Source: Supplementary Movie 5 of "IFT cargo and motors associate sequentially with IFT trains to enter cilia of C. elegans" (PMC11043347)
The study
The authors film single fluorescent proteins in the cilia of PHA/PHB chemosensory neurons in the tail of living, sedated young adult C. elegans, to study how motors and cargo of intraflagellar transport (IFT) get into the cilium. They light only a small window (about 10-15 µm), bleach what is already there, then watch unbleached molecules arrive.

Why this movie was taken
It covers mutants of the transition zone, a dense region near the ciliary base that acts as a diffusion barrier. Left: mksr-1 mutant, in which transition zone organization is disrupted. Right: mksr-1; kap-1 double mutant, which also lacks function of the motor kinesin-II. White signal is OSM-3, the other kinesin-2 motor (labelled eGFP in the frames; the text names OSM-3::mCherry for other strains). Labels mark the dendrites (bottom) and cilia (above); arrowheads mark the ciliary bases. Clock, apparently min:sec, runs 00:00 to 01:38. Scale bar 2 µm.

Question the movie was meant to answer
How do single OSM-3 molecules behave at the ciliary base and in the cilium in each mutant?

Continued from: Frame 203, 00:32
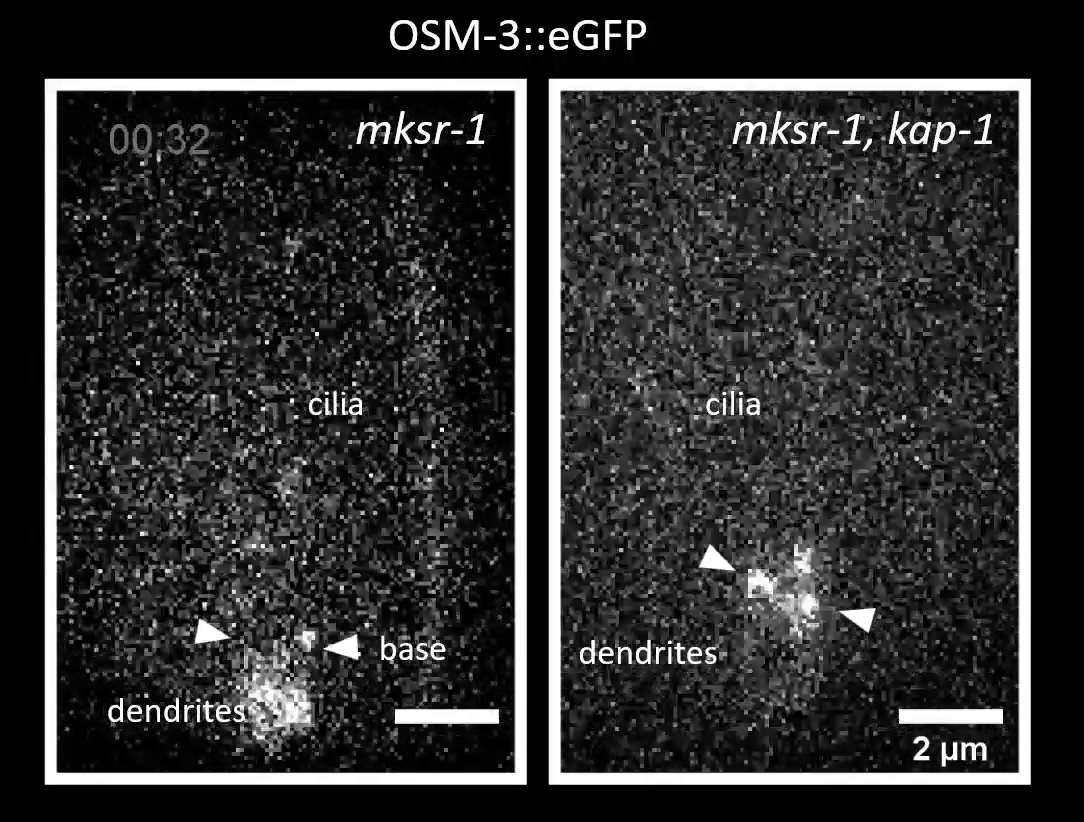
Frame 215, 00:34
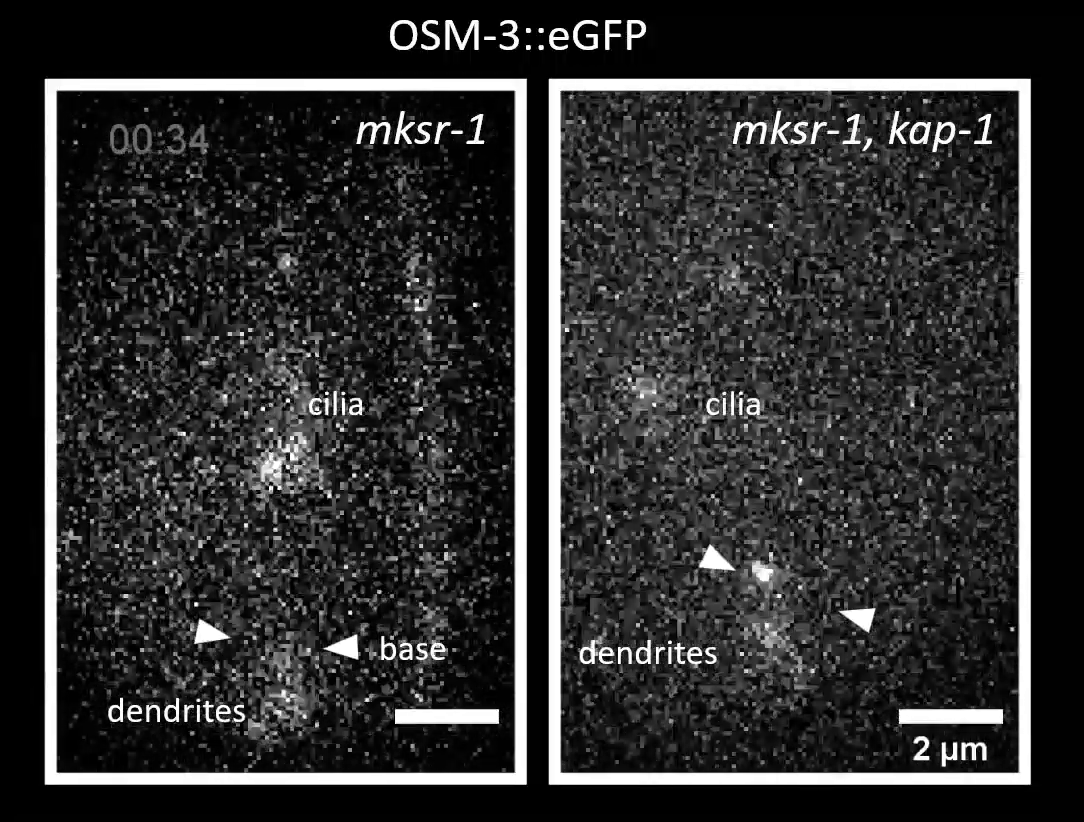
OSM-3 now gives its best hint that it can also move by diffusion inside the mksr-1 cilium. OSM-3 reshapes below the bases until it reaches one base at 00:34. About 0.3 s later the base is dim and a blurred patch is centred about 3.4 µm up the cilium. No kinesin walks that fast, so unbound motors may have slipped through the loosened gate, unless others came into focus. A much fainter motor had also been advancing from about 1.8 to 3 µm at 0.7 µm/s, but it is too dim and compact to account for the patch. Near the tip, the motor that made the long run peaks at about 8 µm at 00:33, then lies about 0.5 µm back toward the base, so its outward run has ended.

In the double mutant, OSM-3 stays within about 0.25 µm of one base throughout, now docked there for about nine seconds, while the other base brightens, then empties by 00:34. A spot past that second base advances about 0.5 µm, then is lost.

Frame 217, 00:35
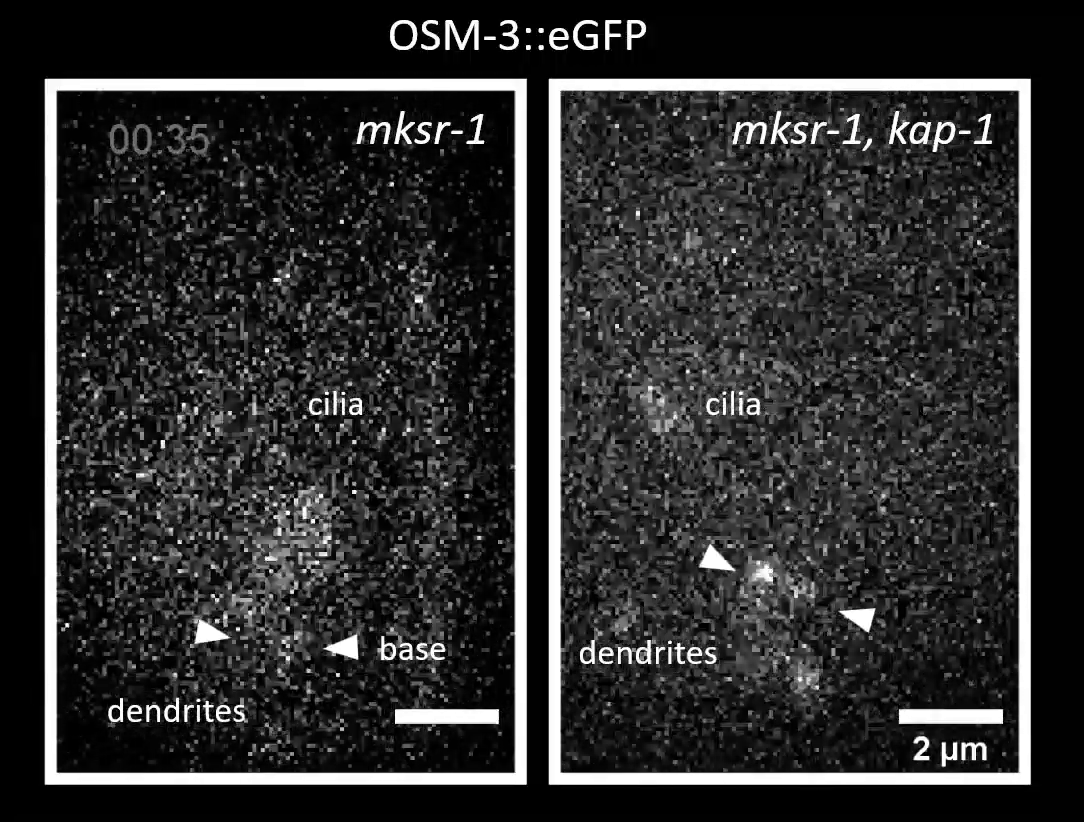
OSM-3 inside the mksr-1 cilium still looks like freely moving motors. The patch that was 3.4 µm up the cilium is replaced by a dimmer, blurred streak reaching from about 2.5 µm down to within 0.6 µm of one base, while the dendrite end empties. A motor walking on a train should stay compact and advance. This signal spreads and lies nearer the base, as expected if unbound motors wander during one exposure. The streak could instead hold new entrants from the dendrite, and identities cannot be followed across this change. The distal motor dims and lies nearly 0.5 µm farther from the tip, so it is moving back toward the base, by diffusion or on a returning train.

In the double mutant, OSM-3 remains at the same base within about 0.1 µm, extending that docking. Weaker signal appears nearer the other base, and dendritic OSM-3 regroups about 1 µm lower, probably still mobile. No compact spot is moving in these cilia.

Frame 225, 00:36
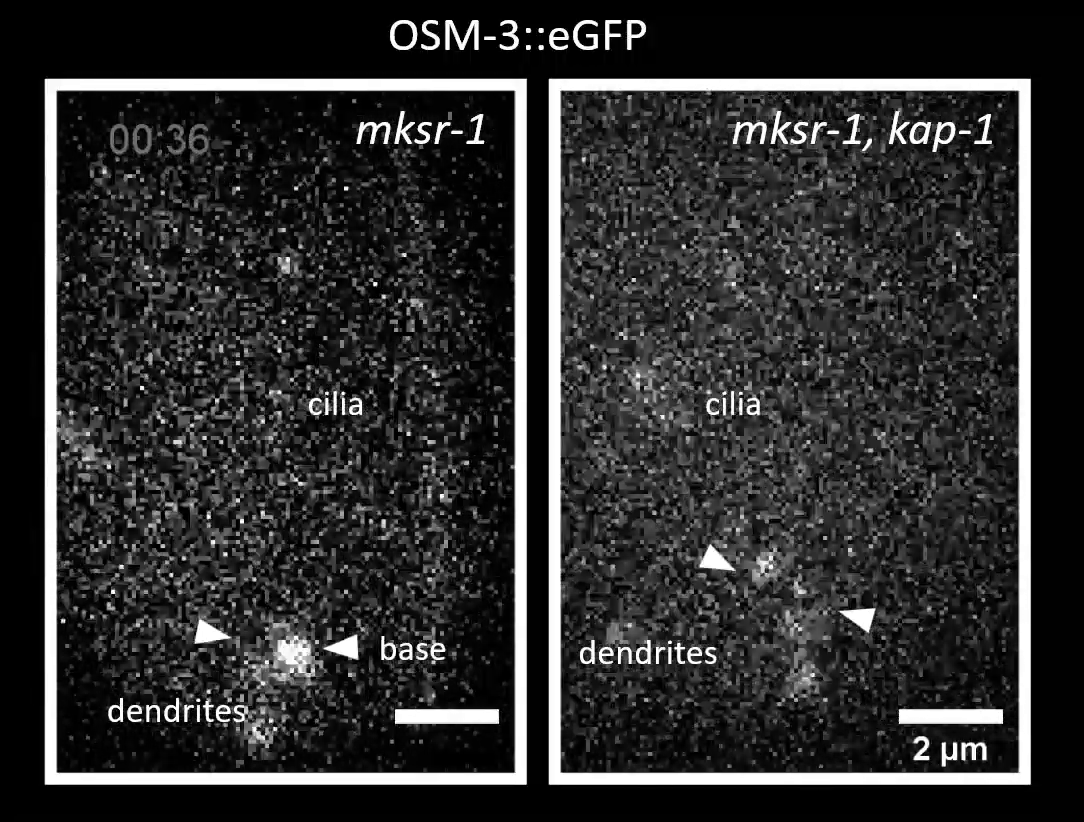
OSM-3 mostly did not stay in the mksr-1 cilium. The blurred signal near the base disappears within a few exposures, leaving base and dendrite nearly empty too, so these motors probably spread too thin to see, bleached or left focus. One faint compact spot does move tipward from about 4 to 4.8 µm near 0.8 µm/s, so a motor is on a train, perhaps the one that was already advancing before the patch appeared. About half a second later a bright OSM-3 cluster sits at one base, with a fainter one about 1.7 µm down the dendrite: another burst from the dendrite, though return from the cilium cannot be excluded. The distal motor retreats to about 6.4 µm, some 1.6 µm back from its farthest point, then signal reappears near 7.3 µm. That fits wandering near the tip or a short return by dynein.

In the double mutant, OSM-3 at the docked base dims and creeps about 0.2 µm tipward, as if beginning to leave. The dendritic cluster in the other neuron barely moves.

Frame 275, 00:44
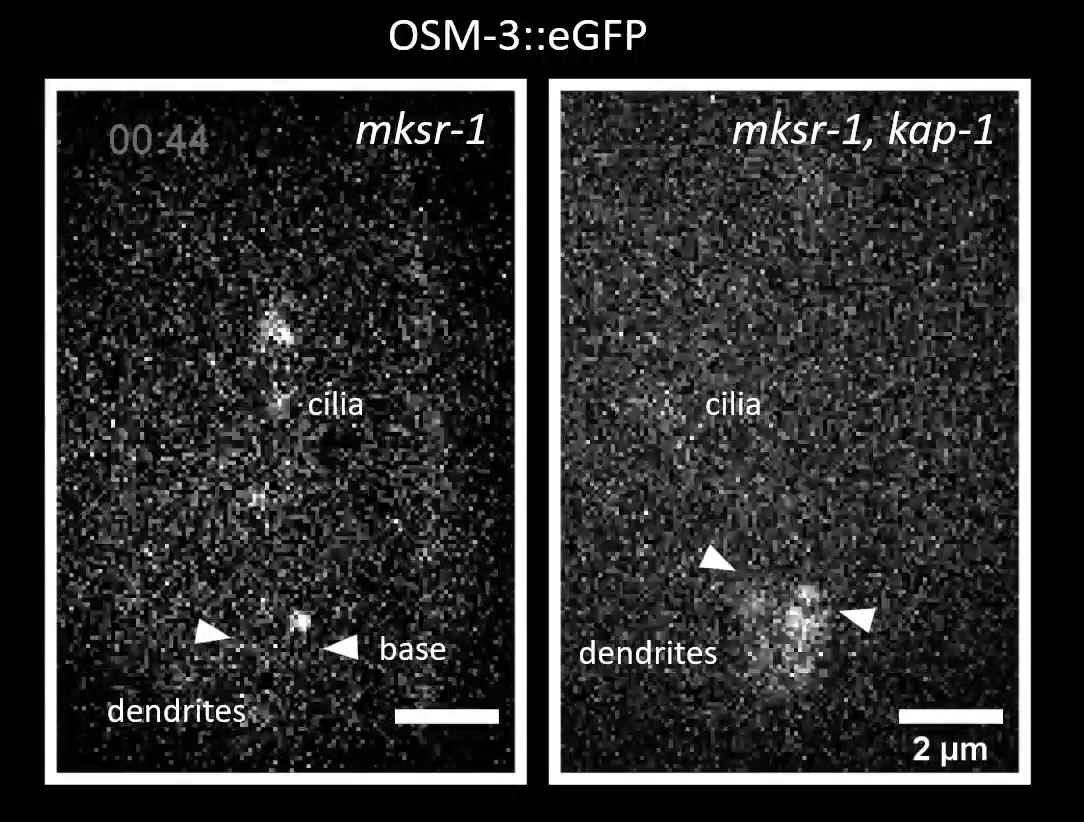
OSM-3 in mksr-1 now enters the cilia in a volley. The burst at the base spreads into the dendrite by 00:37, so most of it was probably undocked, and is nearly gone by 00:40. One motor leaves a base at 00:41, reaches about 1 µm by 00:42 and 2 µm by 00:43, speeding from about 0.5 to 0.8 µm/s. In the other cilium a motor goes from about 1.5 to 4.4 µm between 00:42 and 00:44, near 1.2 µm/s, and another starts about 0.4 µm past that base. Slow starts and faster outer movement fit kinesin-II handing over to OSM-3, although the transition zone itself also slows trains [PMC5331336].

In the double mutant, the long docking ends with entry. The docked OSM-3 accelerates from about 0.25 µm to 1.15 µm past the base by 00:37. A blurred spot seen from 4.9 to 6.3 µm at about 00:39 may be the same motor, which would mean about 2 µm/s. Waiting about eleven seconds at the base can thus precede a rapid departure. OSM-3 then concentrates near the other base, dims by 00:43 and refills by 00:44, indicating turnover.

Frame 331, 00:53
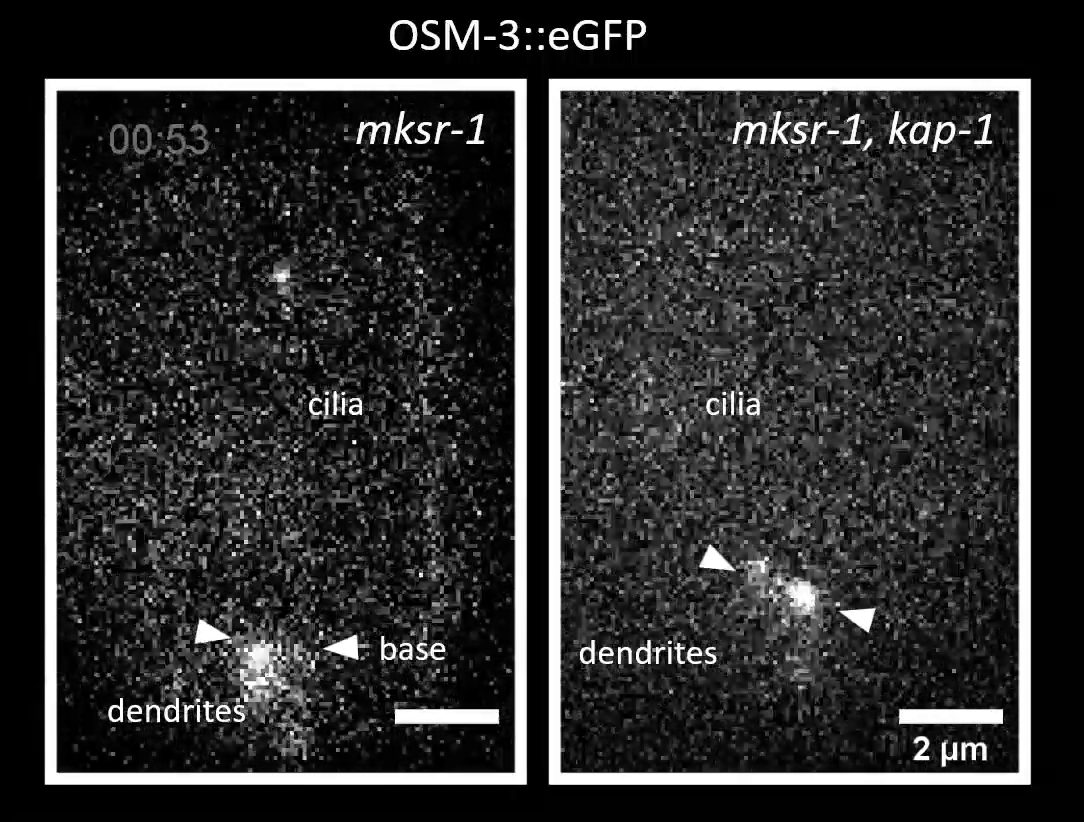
OSM-3 now makes the clearest journey of the movie so far from the disrupted base into the cilium. In mksr-1, the motor 0.4 µm past one base at 00:44 moves at about 0.3 µm/s through the first micrometre, 0.7 µm/s to 2.5 µm and 1.25 µm/s to 4.5 µm by 00:49. It then slows to about 0.5 µm/s on its way to 7 µm by 00:53. The rise strongly suggests a kinesin-II-driven start with handover to OSM-3; the late slowing shows that speed does not simply increase toward the tip. In the other cilium a second motor goes from the base at 00:47 to about 4.8 µm by 00:52. An earlier motor stalls near 5 µm from 00:46 to 00:48, and another runs to 6.4 µm before it is lost. Fresh OSM-3 spreads below the bases, then gathers just beneath one.

In the double mutant, OSM-3 docks at both bases. At one it stays within about 0.25 µm from 00:51; at the other it holds from about 00:50 and brightens severalfold by 00:53, so more motors probably join. Spots about 1.8 µm past that base at 00:46 and 00:52 suggest entry, but show no connected run.

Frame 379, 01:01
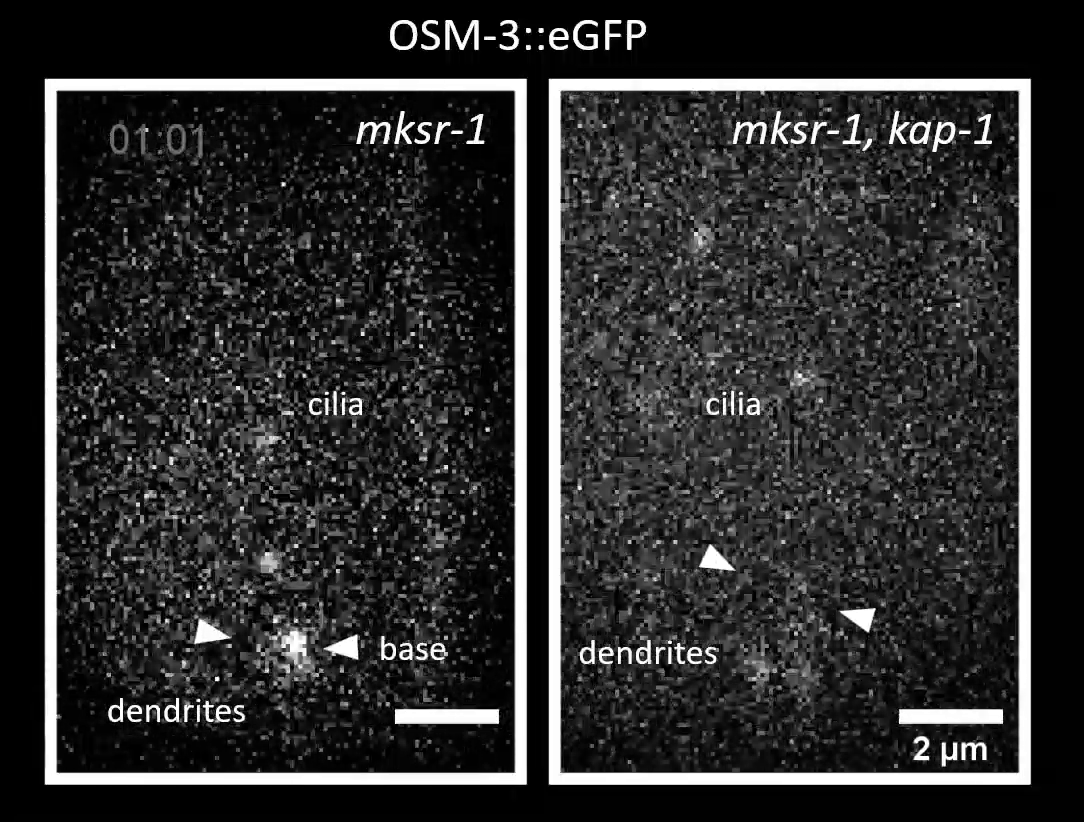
OSM-3 docked at the double-mutant bases now departs into the cilia. At one base the docked motor speeds up after 00:54, from about 0.4 to 1.3 µm. From the other base, where OSM-3 has held within a few tenths of a micrometre for about ten seconds, signal drops by roughly half near 00:57 as a motor runs from about 1.9 to 5.9 µm between 00:56 and 00:58, at 1.5 µm/s. Another leaves at 00:59 and reaches 2.2 µm by 01:00 and about 4.4 µm by 01:01. OSM-3 can therefore wait at the base without kinesin-II and then carry itself inward quickly. The bright source level with the outer cilium lies about 2.5 µm to the side, so it is not a motor held in the cilium.

In mksr-1, two successive motors enter one cilium without such waiting. The leader goes from about 0.5 µm at 00:56 to 4 µm by 01:01, and a follower from the base at 00:58 to 1.6 µm. Both start near 0.5 µm/s, and the leader rises to only about 0.8 µm/s, fitting trains restrained by kinesin-II. Below, the broad OSM-3 patch shifts down the dendrite and returns, so most of it is probably mobile.

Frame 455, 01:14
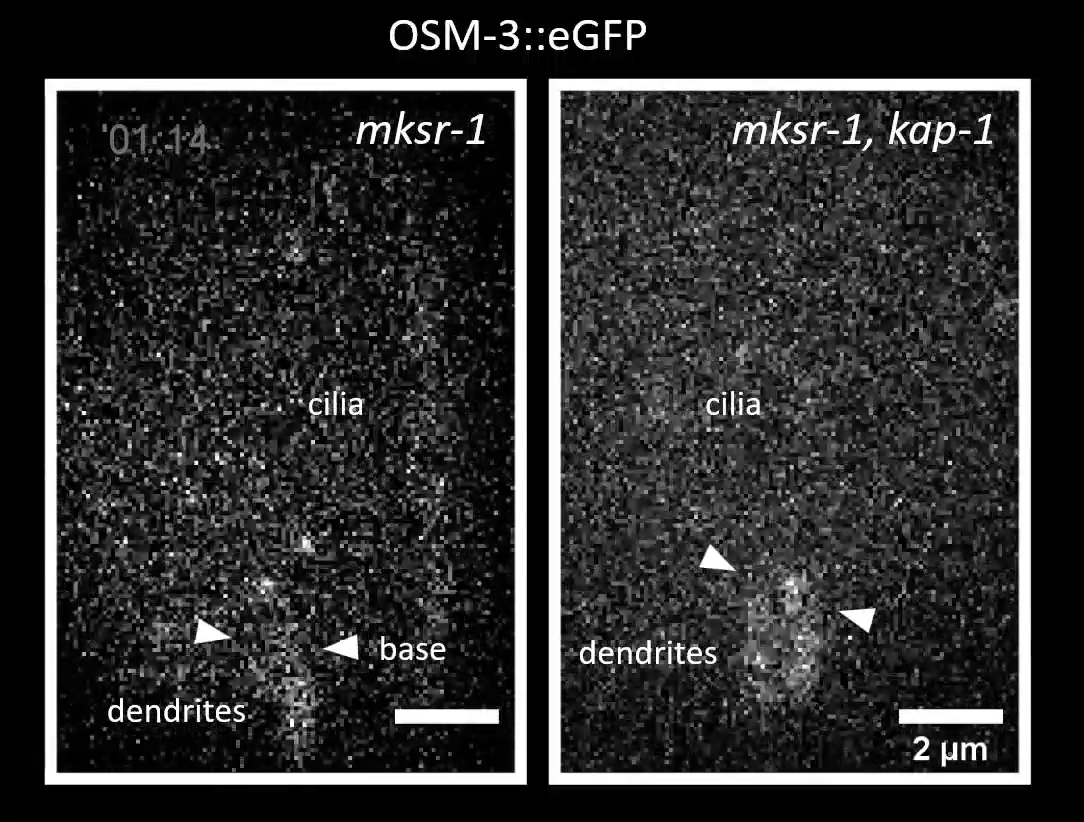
OSM-3 keeps gliding into the mksr-1 cilia, while in the double mutant it waits at both bases. In mksr-1, one motor goes from about 0.6 µm past a base at 01:09 to 1.9 µm at 01:11 and 4.2 µm by 01:12, speeding from about 0.7 to 1.3 µm/s, which fits handover to OSM-3. In the other cilium, one moves from about 0.5 to 2.2 µm between 01:10 and 01:14, also speeding up from about 0.3 to 0.7 µm/s. The earlier follower reaches about 3 µm by 01:03, then is lost in a blur; a spot near 5 µm at 01:07, perhaps the same motor, moves outward at only 0.5 µm/s. Dendritic signal shrinks and reforms, ending as a streak below the bases, so the supply remains mobile.

In the double mutant, OSM-3 holds within about 0.1 µm of one base from 01:03 to 01:10, about seven seconds. At the other base, fainter signal persists from about 01:03 to 01:08, then a brighter spot holds near 0.4 µm from 01:10 to 01:14. One motor runs from about 4.5 to 6.9 µm between 01:06 and 01:08, near 1.3 µm/s. By 01:14 OSM-3 also spreads through about 2 µm of the dendrite ends, probably a largely undocked burst.

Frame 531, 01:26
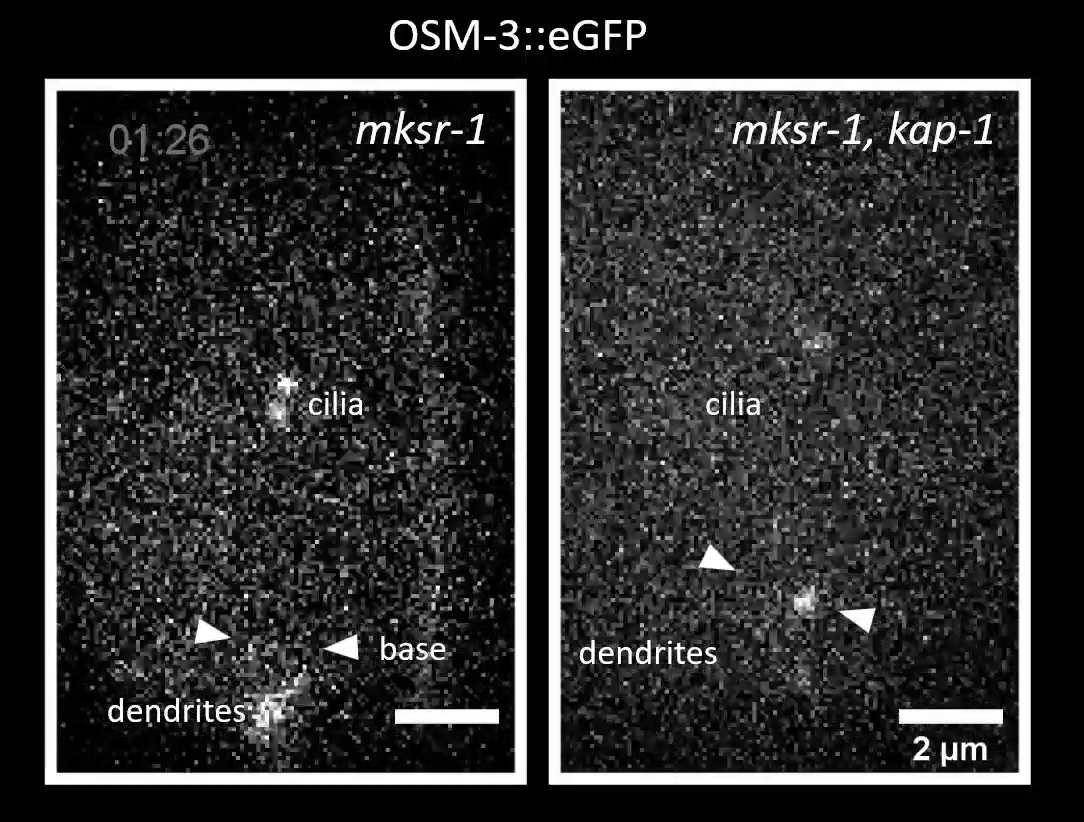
OSM-3 now makes the movie's clearest paired entry in mksr-1, again starting slowly and speeding up. The leader leaves one base at 01:18 at about 0.3 µm/s, reaching 1 µm by 01:21. A second motor separates behind it at 01:22, about 0.6 µm past the base and 1 µm behind. By 01:26 they lie near 5.1 and 4.6 µm, both having risen to about 1.0-1.1 µm/s, fitting a kinesin-II-led start with handover to OSM-3. Their narrowing spacing suggests neighbouring trains rather than one. In the other cilium, one motor advances from about 1.1 to 3.4 µm by 01:16 and another from the base to 2.4 µm by 01:18, at 0.5-0.9 µm/s. The dendritic supply reaches the base at 01:16, then regroups over 1 µm below by 01:26.

In the double mutant, OSM-3 enters directly and fast: a motor leaves one base at 01:18 and runs from about 0.4 to 5.7 µm by 01:22, near 1.4 µm/s, with no slow middle stretch. OSM-3 then docks at that base until 01:23, while the other base holds signal for most of 01:17 to 01:22 and again from 01:25. A last motor is running near 5 µm at the end.

